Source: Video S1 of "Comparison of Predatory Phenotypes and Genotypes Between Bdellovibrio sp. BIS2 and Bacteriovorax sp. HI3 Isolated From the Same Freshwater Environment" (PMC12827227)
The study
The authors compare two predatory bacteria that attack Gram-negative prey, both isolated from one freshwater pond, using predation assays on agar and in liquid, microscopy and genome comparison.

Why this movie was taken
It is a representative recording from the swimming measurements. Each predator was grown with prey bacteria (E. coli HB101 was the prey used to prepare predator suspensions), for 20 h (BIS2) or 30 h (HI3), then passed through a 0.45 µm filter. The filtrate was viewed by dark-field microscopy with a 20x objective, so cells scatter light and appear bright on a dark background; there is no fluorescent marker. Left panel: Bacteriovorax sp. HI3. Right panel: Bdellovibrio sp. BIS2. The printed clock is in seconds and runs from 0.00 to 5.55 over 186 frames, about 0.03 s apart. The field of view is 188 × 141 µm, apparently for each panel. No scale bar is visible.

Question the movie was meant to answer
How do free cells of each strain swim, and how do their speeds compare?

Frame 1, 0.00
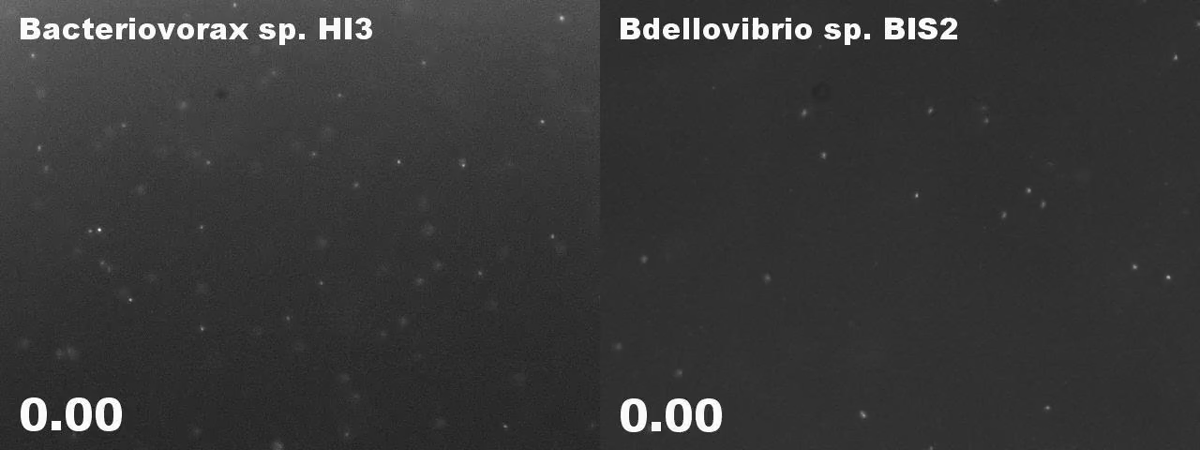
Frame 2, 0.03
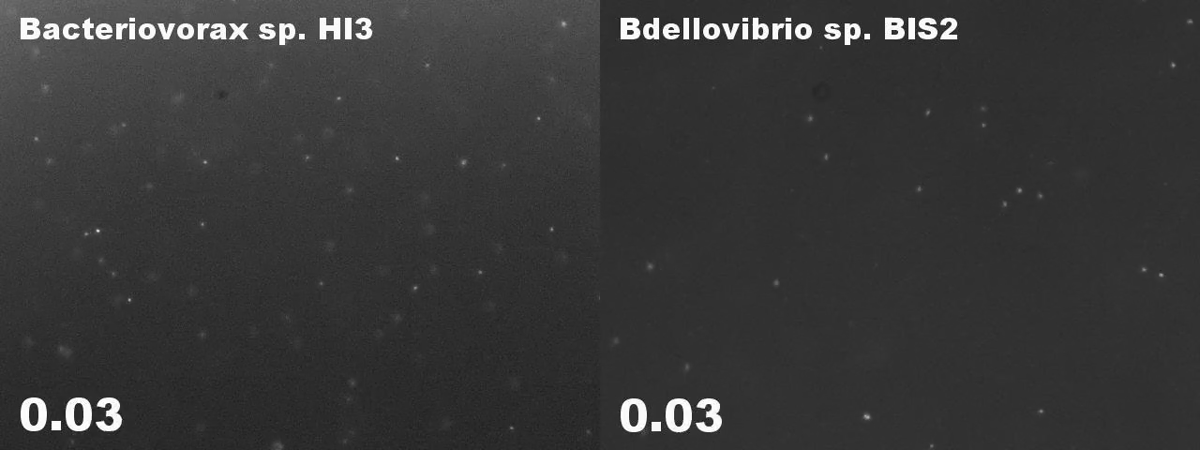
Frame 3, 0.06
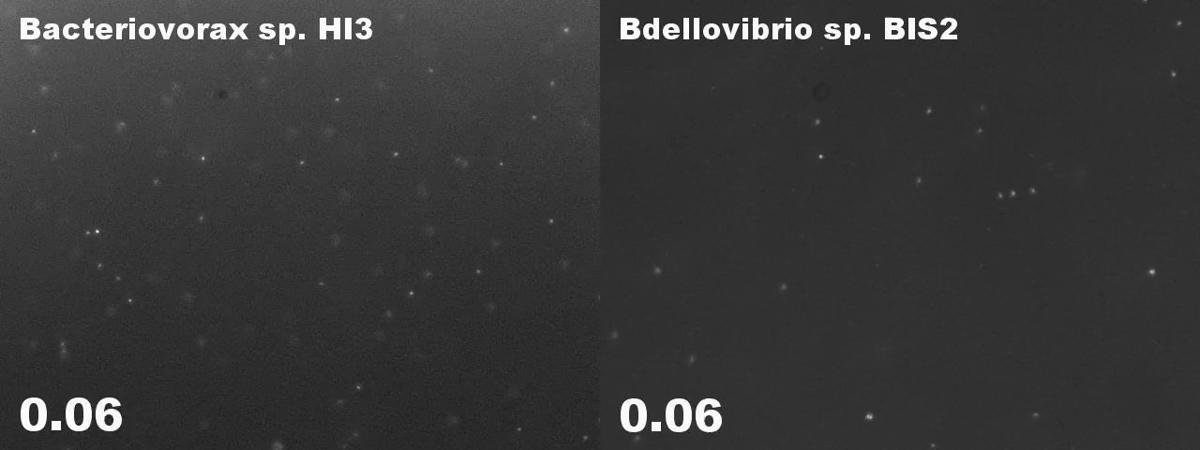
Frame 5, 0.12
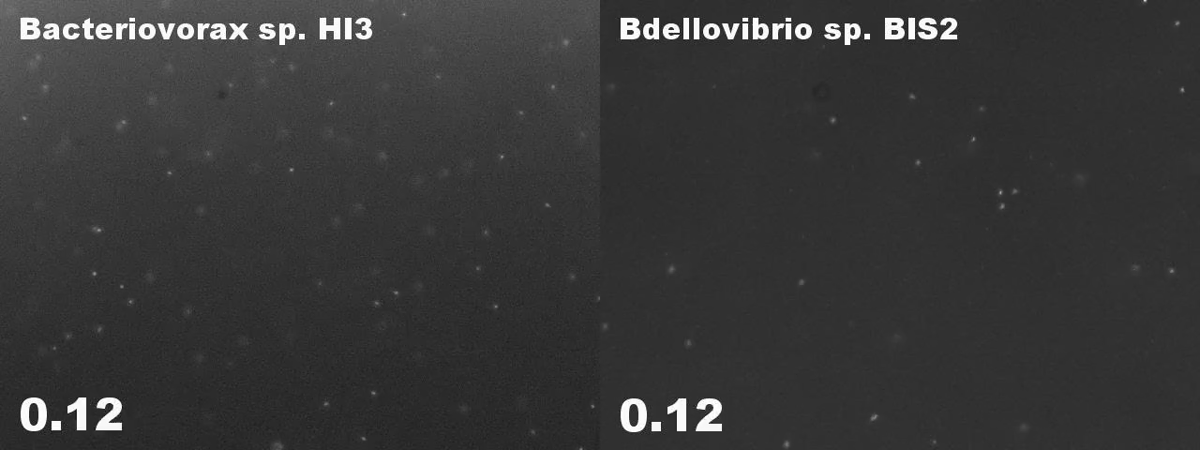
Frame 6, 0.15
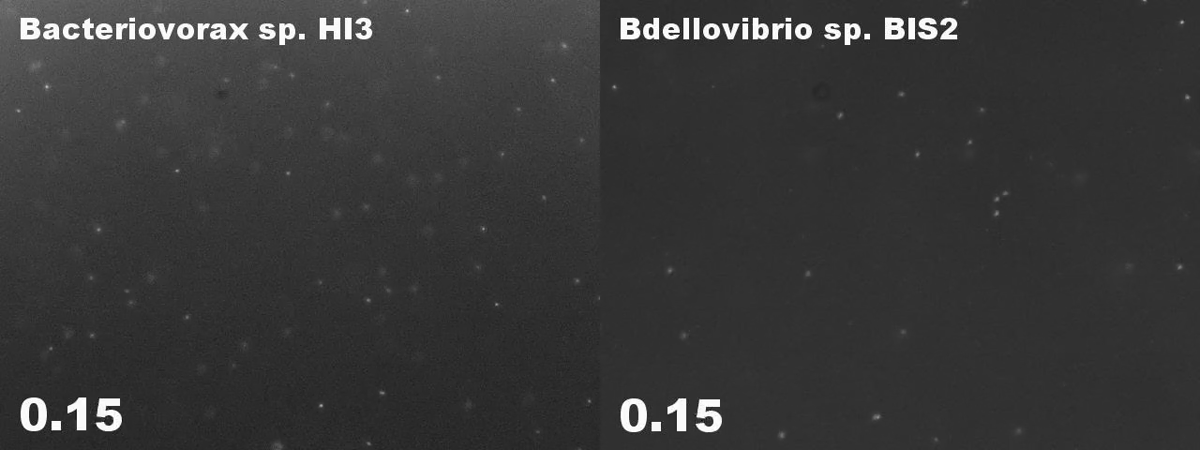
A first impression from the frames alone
BIS2 swimmers share a strong counterclockwise turning bias that HI3 lacks. Seen (tallies from the notes): of 71 BIS2 runners followed for at least 0.3 s, 53 bent counterclockwise, 4 clockwise and 14 ran nearly straight. HI3 gave 55, 58 and 79. The BIS2 bends occur at many headings and positions, so shared flow does not explain them. Established: drag at a nearby surface on a counter-rotating body and flagellum gives one-handed circling in other bacteria. Inference: BIS2 may swim or gather close to one glass wall, perhaps hunting in a surface layer, or its curved body and flagellum may be intrinsically chiral. HI3 may swim in the bulk, or mix forward and backward runs evenly. The background, which asks only about speed, does not predict this. Tracks re-counted after breaks are not fully independent.

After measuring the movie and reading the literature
Bdellovibrio swims in one-handed arcs; its pondmate doesn't
In one movie, 48 of 53 fast Bdellovibrio cells curve counterclockwise on the screen and 1 clockwise, while the other pond predator curves equally both ways (31 and 30 of 74); swimming along one glass wall is the likeliest but untested cause.

What cannot be settled first: neither the distance from the glass nor a second field is available, so the cause of the difference and whether it belongs to the strains are untested. What follows holds for the cells in this one movie.

The first reader saw Bdellovibrio BIS2 bend counterclockwise and Bacteriovorax HI3 bend both ways. That is correct. Loops are visible by eye in a time-coloured projection. Tracking gave 59 counterclockwise, 8 clockwise and 4 straight BIS2 runs of 71, against 42, 49 and 26 of 117 for HI3. With fast fragments joined into cells, BIS2 is 48/1/4 of 53 and HI3 31/30/13 of 74; four separated snapshots give 24/0/1 and 8/7/3. The bias holds at all headings, positions and times, on arcs of about 23 µm radius. It is a property of fast cells: slow BIS2 runs are 6 to 5, and the seven longest tracks only 5 to 2.

The count is sound. Mirroring or reversing the movie flips it, HI3-level noise leaves it, and BIS2 cells pasted into the HI3 movie make it appear there.

The likeliest cause is wall circling, known in E. coli and, with the same fast-class asymmetry, in P. aeruginosa near glass. A chiral cell in open water would seem to turn both ways, so something must break the up/down symmetry (inference). The BIS2 view has fewer diffuse objects, 11% against 36%, and steadier brightness along tracks (p=0.005), as if BIS2 moved in a plane and HI3 was viewed deeper in the chamber.

Several measurements do not help this reading. Tracked cells are equally sharp in both strains, sharpness does not predict the BIS2 bias, run durations do not differ, tracks seldom fade before ending, and the sharpest, steadiest HI3 cells are still balanced, 14/10/5. The last is expected in mid-water but equally fits a real strain difference. I hold wall circling of BIS2 at about 75%, filming depth as the main reason for the contrast at about 50%, and a true strain difference at about 40% (these can both contribute). 'Hunting in a surface layer' has no evidence here. True handedness is unknown.

The source paper reports speeds only; its one plot of this experiment, Fig. S4, could not be displayed. Surface capture of Bdellovibrio is, from memory, published (Jashnsaz 2017, not opened; cited). I rate this a real, unreported case of a known kind. Filming both strains at both walls and mid-chamber would decide.

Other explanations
1. Real strain difference at the same wall distance (HI3 less wall-held, or a mix of forward and backward swimmers). For: same chamber type in Methods; tracked cells equally sharp, and sharp, steady HI3 cells balanced; flagella look different in TEM. Against: deeper HI3 view; HI3 turning not coherent within tracks, 13 of 24 window pairs mixed. Sharp reversals were rare, 2 in 103 s (HI3) and 1 in 57 s (BIS2), but the tracker tends to break at reversals, so this is weak. ~40%.
2. Intrinsic chirality without a wall: argued out by symmetry unless cells climb or sink together; not measured. ~5%.
3. Flow, drift or vortex: same sense at all headings and positions; mean fast-cell velocity -10±5, 1±6 µm/s, so a weak leftward drift is possible but cannot make many small circles. <3%.
4. Tracker bias or HI3 noise: mirror, reversal, noise and paste-in controls. <2%.
5. Re-counting a few cells: 48/1 linked, 24/0 in snapshots. <2%.

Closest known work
Nearest opened: PMC5155295 (passages). P. aeruginosa, one polar flagellum, near glass; its fastest class has mostly CCW and linear sections with a significant CW-CCW asymmetry, and its slow class alternates CW and CCW. Same: one-handed fast swimmers, unbiased slow ones. Differs: species.
PMC4438609 (passages): E. coli circles CW at a solid no-slip wall, CCW at a liquid-air or slip surface; same mechanism.
PMC2791853 (passages): B. bacteriovorus has a single polar tapered helical flagellum; no trajectories in what I read. PMC6232129 (passages): no trajectory result in what I read.
Lead not opened: Jashnsaz et al. 2017 'Hydrodynamic hunters' (Biophys J); not found by search and a guessed id was unavailable. From memory: self-generated flow pulls B. bacteriovorus onto surfaces and into orbits round defects. It is cited in PMC10482364 (passages opened) only for 'hydrodynamic forces play a role'. It may already report handed circling on flat glass.
Left as new: the measured one-sided bias in Bdellovibrio BIS2 and its absence in Bacteriovorax HI3 in this recording.

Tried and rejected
- First tracker: low thresholds, fragmented; BIS2 75/15 then 51/13, HI3 114/103 then 55/47. Replaced.
- Depth by sharpness of tracked cells: no support. First tracker gave more bias in the less sharp BIS2 cells (21/2, 17/7, 13/4); fast runs show no trend.
- Brightness: fast BIS2 14/2, 19/0, 17/0 from dim to bright, too few exceptions to lean on.
- Track endings by fading: 3 of 45 BIS2, 0 of 59 HI3; uninformative.
- Blob counts by scale were spoiled by compression speckle.
- HI3 heading imbalance (6/21, 15/7) shrank in fast runs (5/11, 9/4); left as noise.
- Curvature before and after reversal: too few reversals.
- Idea that depth biases the published speed gap: not supported by any measurement here; my fast-run means (HI3 79.5, BIS2 92.3 µm/s) agree with the paper, though runs were selected >=60 µm/s.

